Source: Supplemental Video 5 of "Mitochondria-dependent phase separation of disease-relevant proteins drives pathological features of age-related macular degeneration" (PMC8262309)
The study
The authors ask how the human variants of the cholesterol transporter ApoE (ApoE2, ApoE3, ApoE4) affect the health of the retinal pigment epithelium (RPE), the tissue damaged in age-related macular degeneration. They express each variant in primary pig RPE cultures, with or without A2E, a lipofuscin bisretinoid used as a stressor.

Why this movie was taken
It is one of eight movies of autophagosome traffic. These cells express mCherry-tagged human ApoE3 and were not treated with A2E. Green is GFP-LC3, which labels autophagosomes; the mCherry channel is not shown. Live spinning disk microscopy, single panel. The first frame has the green signal only; the last also has green spheres (software-detected spots) and lines (their tracks), coloured by time from purple/blue (early) to red (late). The printed clock reads 0 in the first frame and 7 min 1.9 s in the last; whether the recording plays once, or first plain and then again with tracks, is unsure. Scale bar 7 µm.

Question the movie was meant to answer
How many autophagosomes are there in ApoE3-expressing cells, and how fast, how far and in what manner do they move?

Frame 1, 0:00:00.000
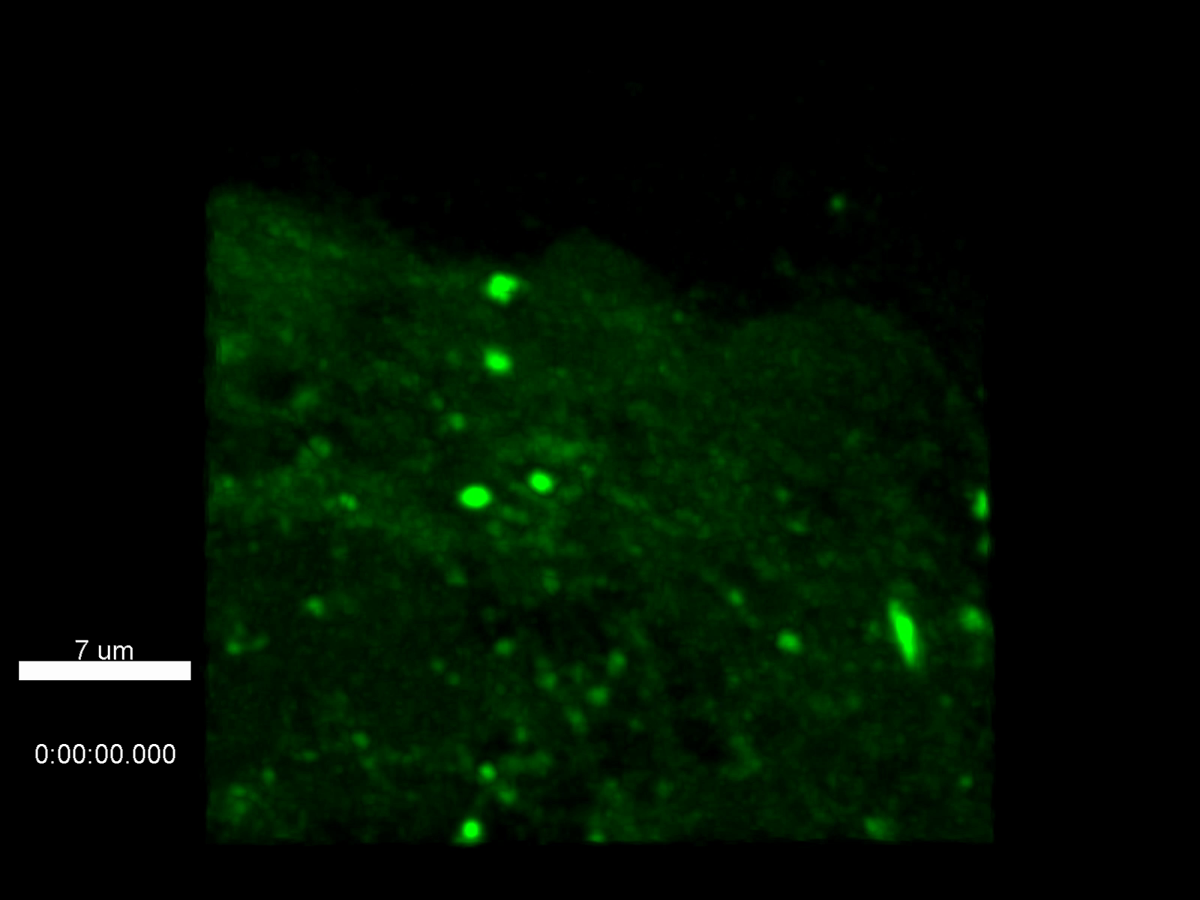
Retinal pigment epithelium (RPE) cells support photoreceptors and digest their shed outer segments for life, so they depend on efficient lysosomal clearance. Autophagy handles their own worn-out organelles and proteins: a membrane carrying lipidated LC3 closes around cargo, and the resulting autophagosome generally travels along microtubules, driven by dynein and kinesin, until it fuses with a lysosome. Earlier RPE work linked A2E and excess cholesterol to ceramide build-up and tubulin acetylation, which hindered this traffic. ApoE exports cholesterol, so its variants could plausibly alter it. This unstressed ApoE3 cell shows how autophagosomes behave without A2E.

The cell is already carrying out some autophagy. Most GFP-LC3 area is a faint haze, the unlipidated cytosolic pool, ending at a scalloped border that is probably the cell's edge. Against it stand several bright puncta about 1 µm across, the size expected of autophagosomes, and a couple of dozen dimmer ones, which may be smaller, still forming or out of focus. One bright structure nearly 3 µm long could be an elongated autophagosome, touching neighbours, an LC3 aggregate, or a vesicle smeared by movement. The puncta are scattered rather than gathered in one cluster. A single frame cannot show which are moving, or whether these numbers reflect formation or slow clearance.

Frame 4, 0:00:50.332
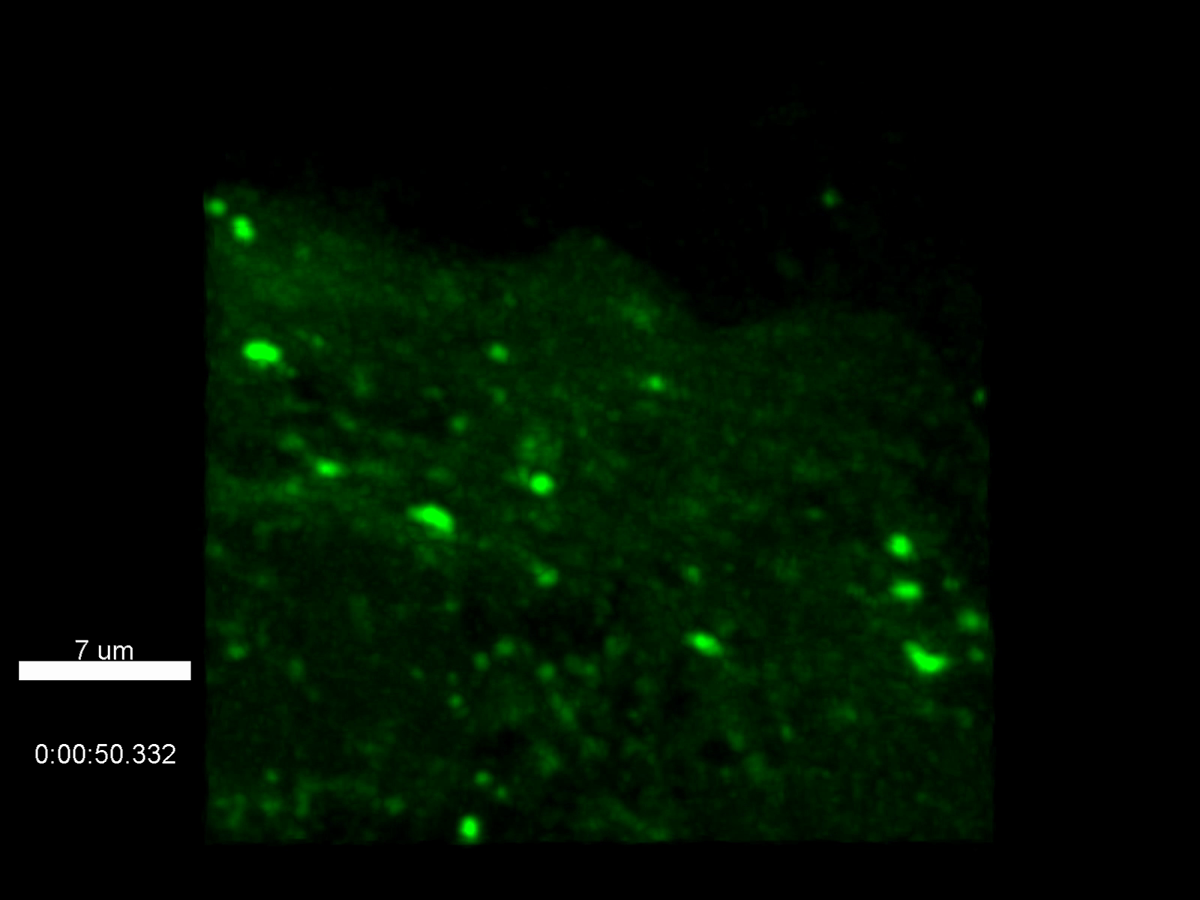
The cell transports some autophagosomes while holding others in place, so motility differs from one vesicle to the next. Two bright GFP-LC3 puncta, one mid-cell and one lower in the field, barely moved in 50 s (about 0.1 µm) and may be tethered or off the microtubules. The mid-cell one's large neighbour sat nearly still for about 33 s, then shifted about 1.6 µm in the next 17 s and became elongated, at a clear angle to that shift, so it may have been turning or tugged from more than one side. A pause followed by a run is what intermittently engaged motors on a microtubule would produce, though microtubules are not labelled. Another punctum, beneath the cell border, moved about 1 µm away and back, dimming by the end; focus drift, or acidic quenching of GFP after lysosomal fusion, could explain that.

The punctum closest to the border vanished within 17 s, and bright ones appeared at the cropped side of the field, probably by travel or focus change rather than new formation. The 3 µm structure resolved into separate puncta, so touching autophagosomes now seem likelier than one aggregate.

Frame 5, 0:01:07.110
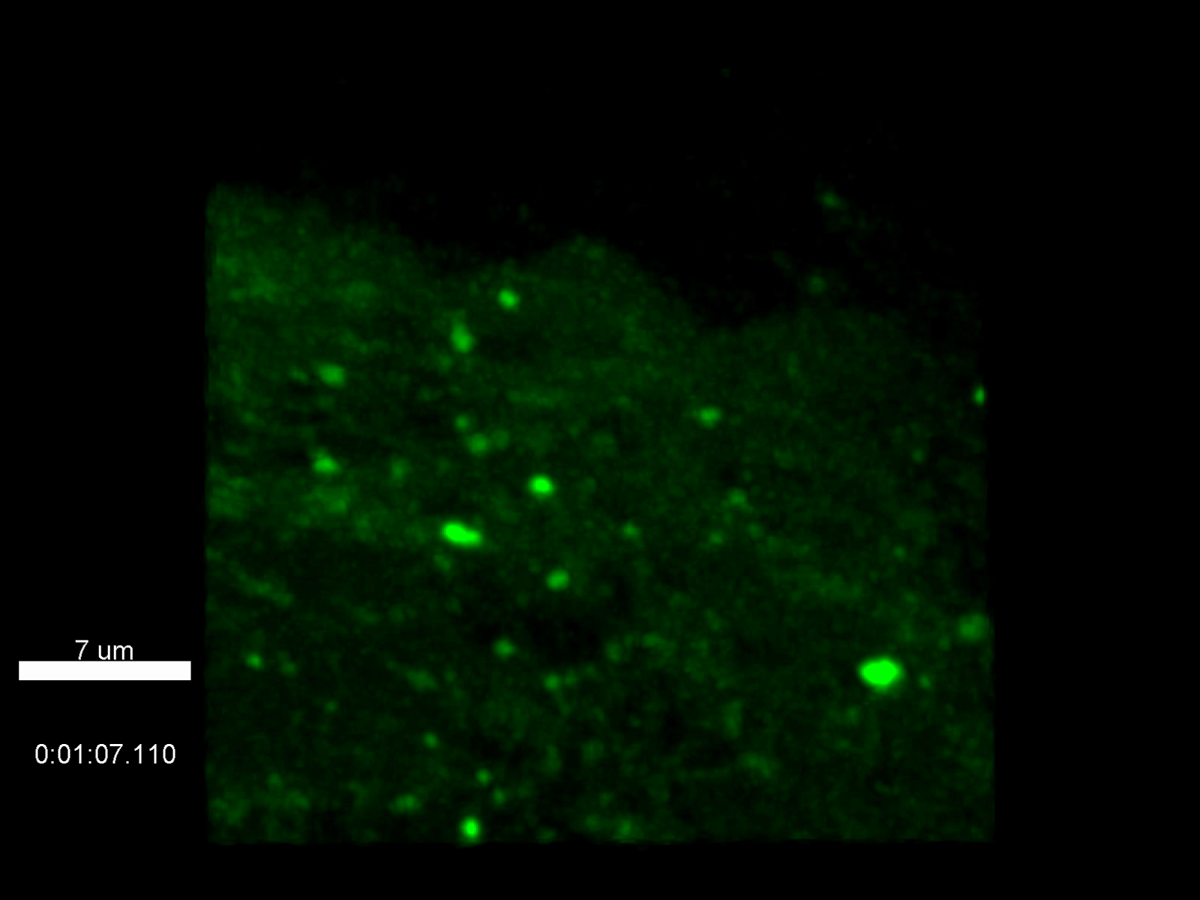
The cell keeps both its moving and stationary autophagosomes, and the most mobile region is now the right-hand group of bright GFP-LC3 puncta. Within 17 s three separate puncta there, and a fourth about 9 µm away, left their positions, and one brighter body about 1.7 µm across now sits roughly 2 µm from the nearest. Autophagosomes may have converged on it and clustered or fused, but overlap or a vesicle rising into focus would look the same. Motor-driven runs of a few tenths of a µm per second would cover these distances, but the gap between frames hides the paths.

The large mid-cell vesicle moved another 1.2 µm or so but turned through more than a right angle, heading back across the cell and deeper, now elongated along its new path. That is a change of direction rather than a continued run, as expected if opposing motors took over or it switched to another microtubule. Its compact neighbour and the lower punctum remain in place after 67 s, which strengthens the case for tethering or lack of motor engagement. Two puncta near the cell border now lie where none was bright before, and others have gone from the left side, consistent with traffic or focus change.

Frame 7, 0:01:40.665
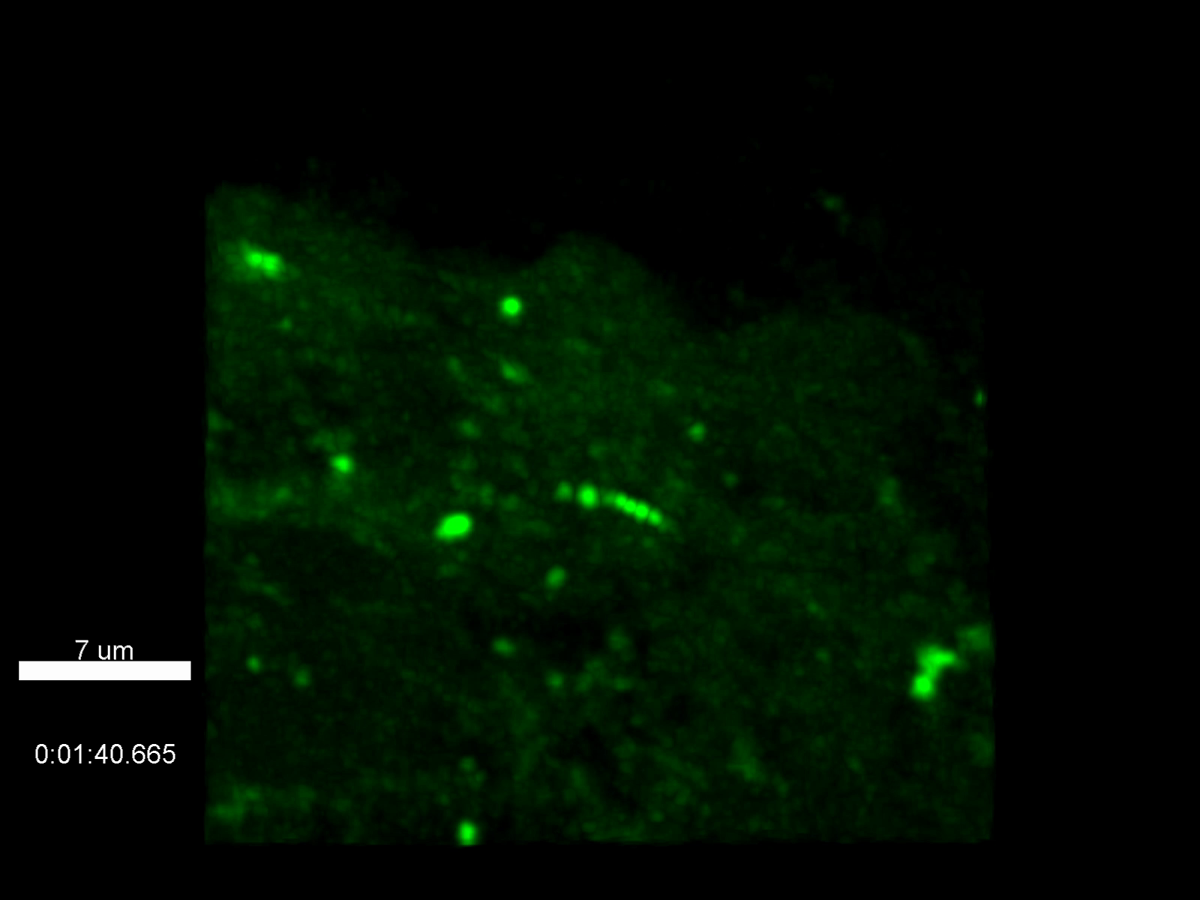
The cell switches individual autophagosomes between stationary and travelling states within tens of seconds. The compact mid-cell GFP-LC3 punctum, still for 67 s, moved about 2 µm in the next 17 s, so a temporary hold fits it better than the permanent tethering I suggested. Its large neighbour did the reverse: its run ended and it rounded up. The lower punctum has still hardly moved.

A beaded streak now ends beside the compact punctum. The beads are probably one autophagosome recorded repeatedly as it ran during acquisition of a z-stack, though a row of small vesicles is possible. A similar, shorter string lay about 7 µm away 17 s earlier, roughly in line with it; if this is the same vesicle, it averaged about 0.4 µm/s, a speed typical of microtubule motors.

The bright right-hand body gave way to a bent, lobed structure 2–3 µm away. This favours a cluster being pulled along or apart over complete fusion, but a single vesicle changing direction during capture could look similar.

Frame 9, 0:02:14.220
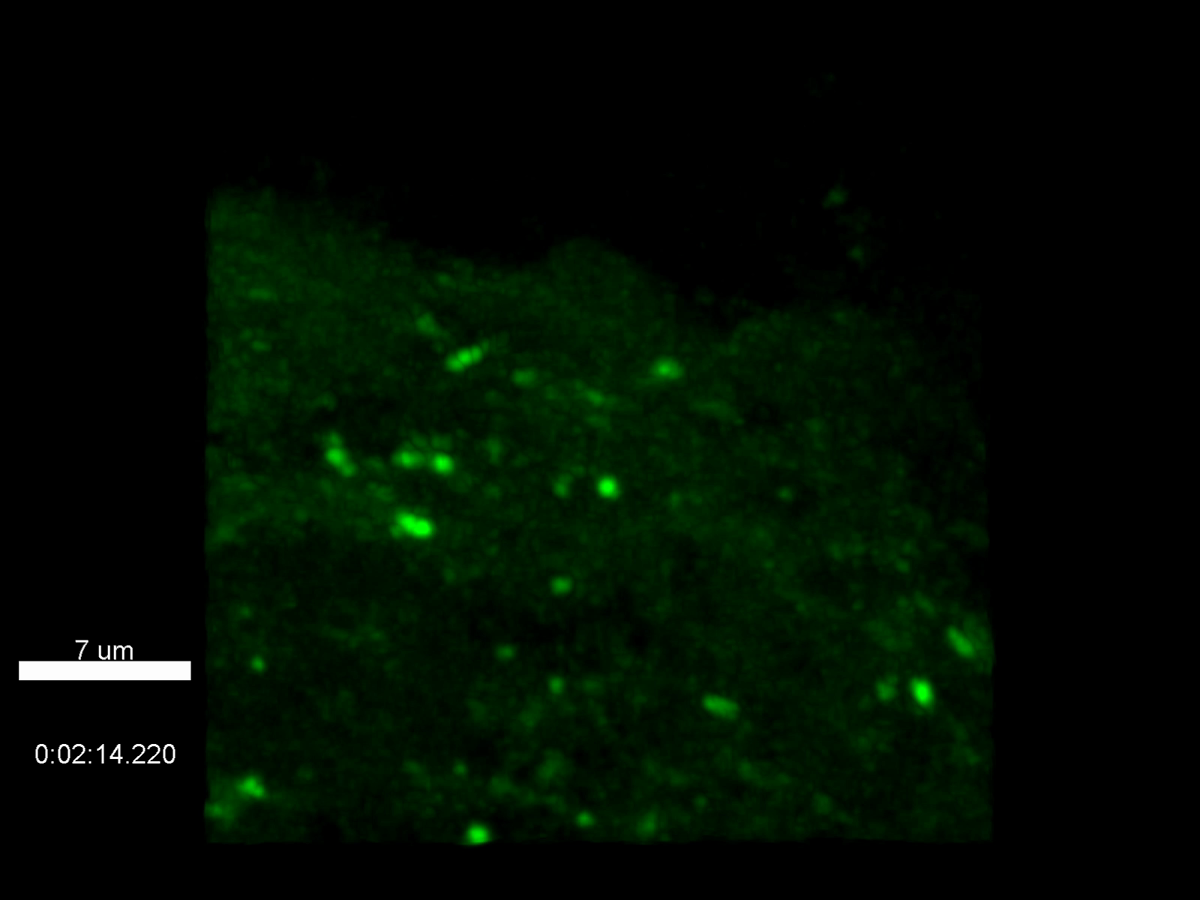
The cell keeps cycling its autophagosomes between pauses and runs. The large mid-cell GFP-LC3 vesicle, whose run I said had ended, had only paused. It crept about 0.5 µm, then advanced a further 1.2 µm in the last 17 s, elongating again as it did, as expected if motors re-engaged. The punctum near the border held still for 17 s, then vanished as a short beaded streak appeared about 3 µm deeper in the cell. If this is the same vesicle, it left at 0.16 µm/s or more, probably on a microtubule.

The long mid-cell streak was gone within 17 s, which favours one travelling autophagosome over a row of small ones. The right-hand lobed structure has come apart. Its lower lobe stayed in place while its other signal dispersed, so a transient cluster fits better than complete fusion. The lower punctum shifted only about 0.4 µm, and several dim puncta hardly moved, so a slow population persists alongside the mobile one.

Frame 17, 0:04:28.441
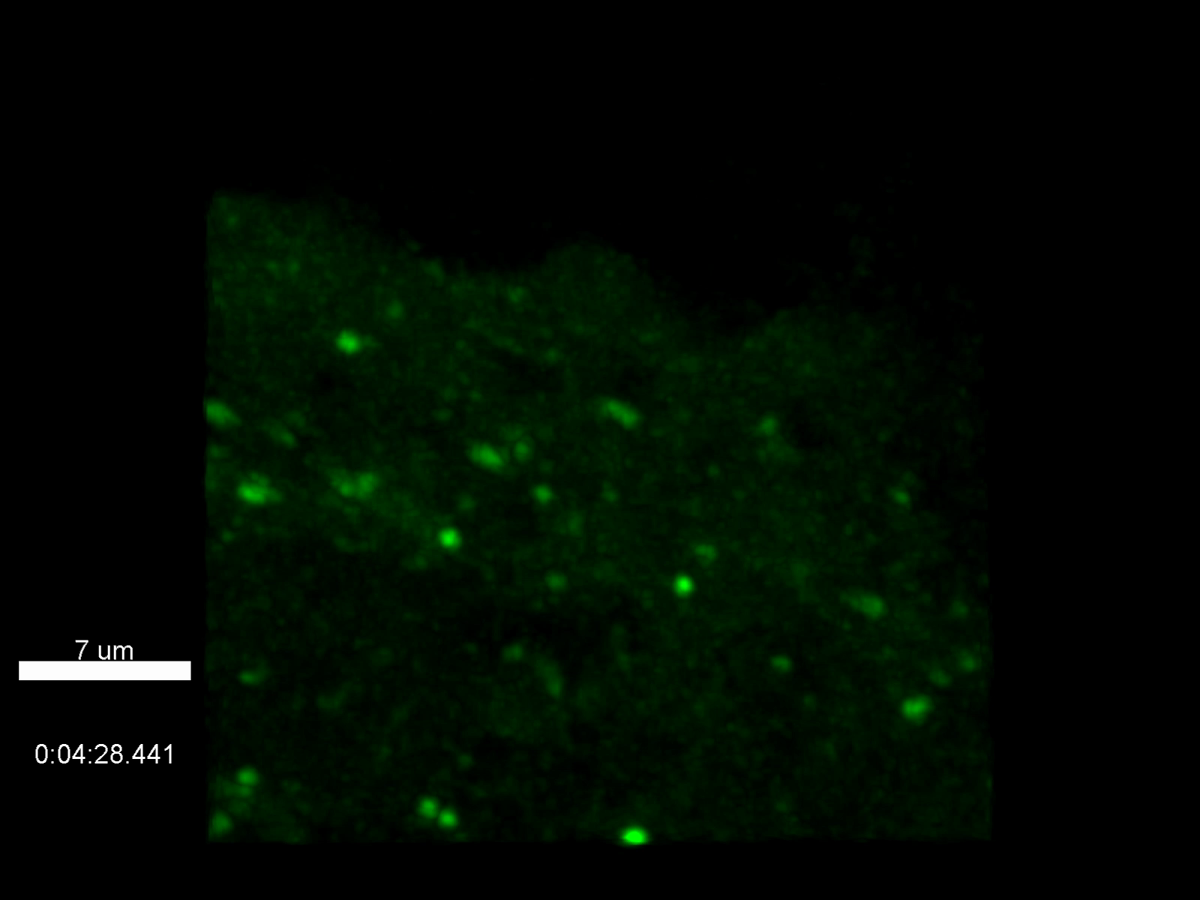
The cell moves autophagosomes past others that stay put for more than a minute, so both behaviours coexist within a few micrometres. The large mid-cell GFP-LC3 vesicle, after hovering for about 34 s, probably ran almost 4 µm toward the left in the 17 s before 3:04 (about 0.2 µm/s), paused for about 34 s, then travelled another 3 µm, trailing a faint tail at 4:11. That averages about 0.05 µm/s net over the interval, as expected when pauses dominate. Space it vacated holds a small punctum that brightened and then stayed within about 0.2 µm for at least 67 s, possibly tethered or rising into focus. Another, about 10 µm away on the far side of the mid-cell, appeared at 3:55, brightened by 4:11 and has not moved since.

A beaded streak about 3 µm long crossed the region beneath the cell border at 3:04 and was gone 17 s later, another probable rapid run. The lower punctum held until about 3:38, but a pair now lies 1-2 µm away, so even its hold may be temporary. The right-hand group has thinned, by dispersal or loss of focus; no fusion is evident.

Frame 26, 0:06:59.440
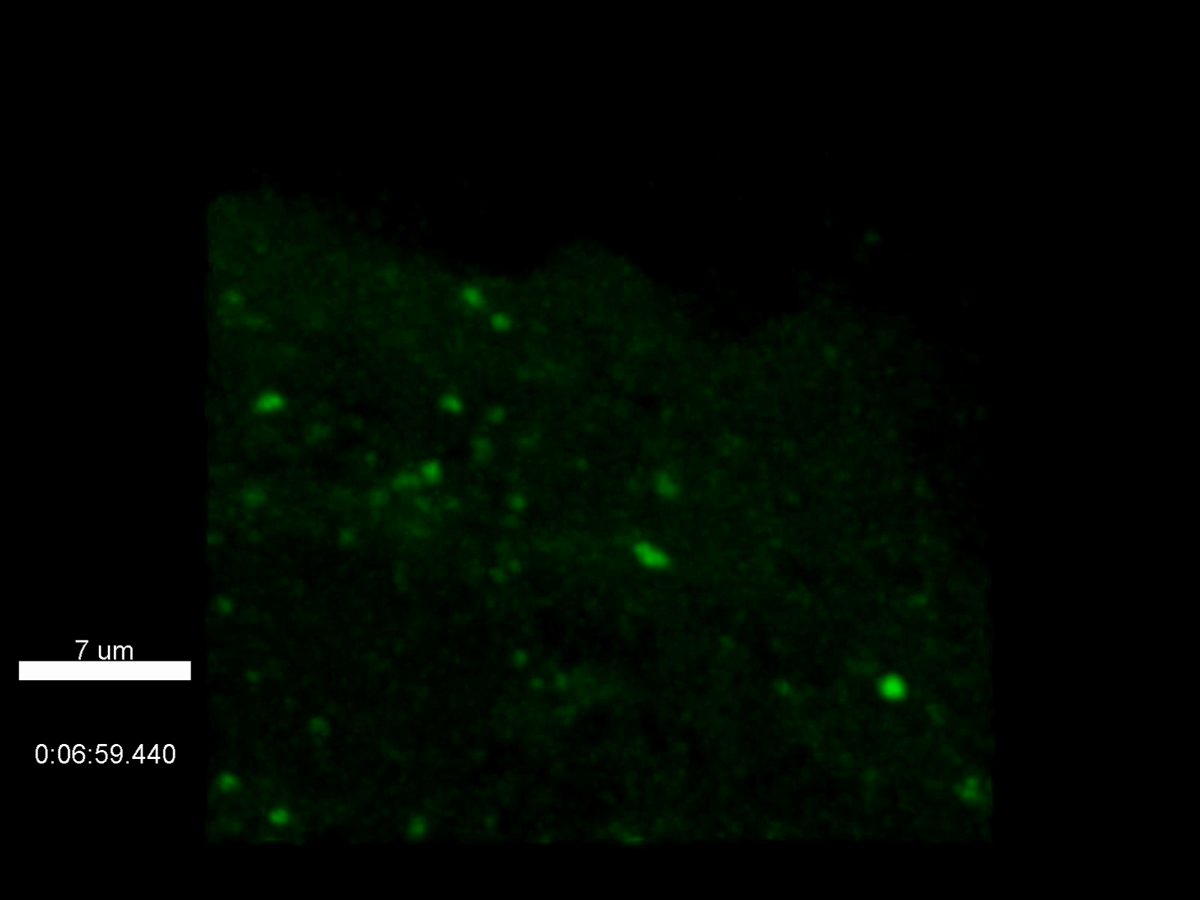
The cell releases a long-held autophagosome back into traffic, so even a pause of nearly three minutes can be reversible. The brightest mid-cell GFP-LC3 punctum, the one that appeared at 3:55, stayed within about 0.5 µm until 6:42, becoming elongated or lobed late on, then moved about 1.9 µm in 17 s, stretched along its path. Motors re-engaging would explain this, though a neighbour joining or separating could contribute to the change in shape.

Just beneath the border, a punctum seems to have moved 2–3 µm one way by 5:18 and back by 5:35. If it is one vesicle, that reversal suggests opposing kinesin and dynein activity. A beaded streak at 5:35, gone by 6:09, marks another probable rapid run.

About 10 µm to the left of the released vesicle, the small punctum I suggested might be tethered held for another 80 s or so while fading, crept about 0.6 µm by 6:26 and was gone by 6:42. Release, GFP quenching after lysosomal fusion or defocus would all look like this, and the cytosolic haze has fallen to less than a third of its starting level, so photobleaching or focus drift prevents reading the fading as clearance.

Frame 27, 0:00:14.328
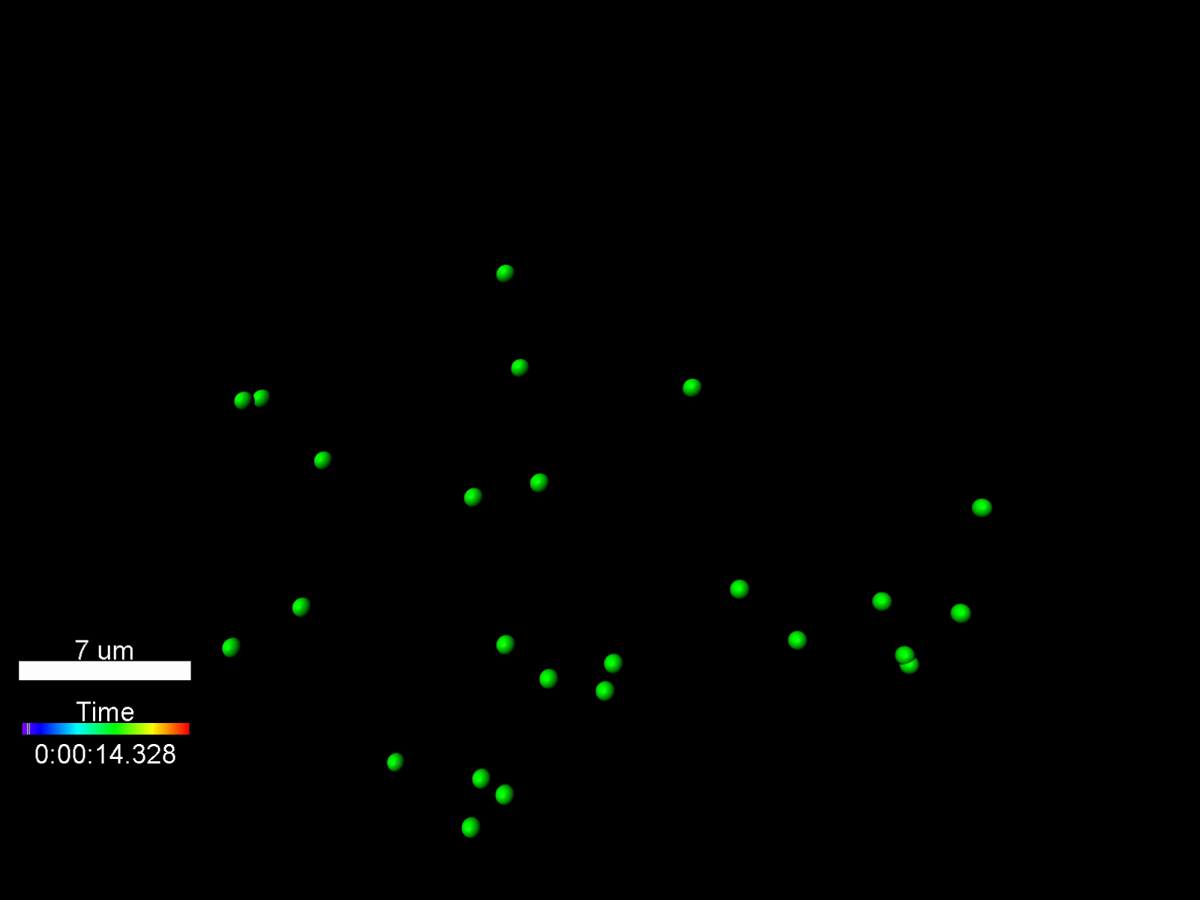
The cell has not lost its cytosol or reset its autophagy. The clock has returned to 14 s, so this is almost certainly the same recording replayed with detected spots in place of the GFP-LC3 image, and no new biology is added. It puts a number on the early autophagosome pool: about 25 spots in this part of the cell, close to the several bright and couple of dozen dim puncta I estimated at the start. They spread from beneath the border into the interior without gathering at one site, as expected when vesicles are dispersed along a microtubule network.

Two pairs lie less than 1 µm apart, one on the left and one in the right-hand group, so autophagosomes there may be touching or stacked in depth. Some spots could be LC3 aggregates, and the uniform sphere size says nothing about vesicle size. No tracks are drawn yet, so speed and direction cannot be read here.

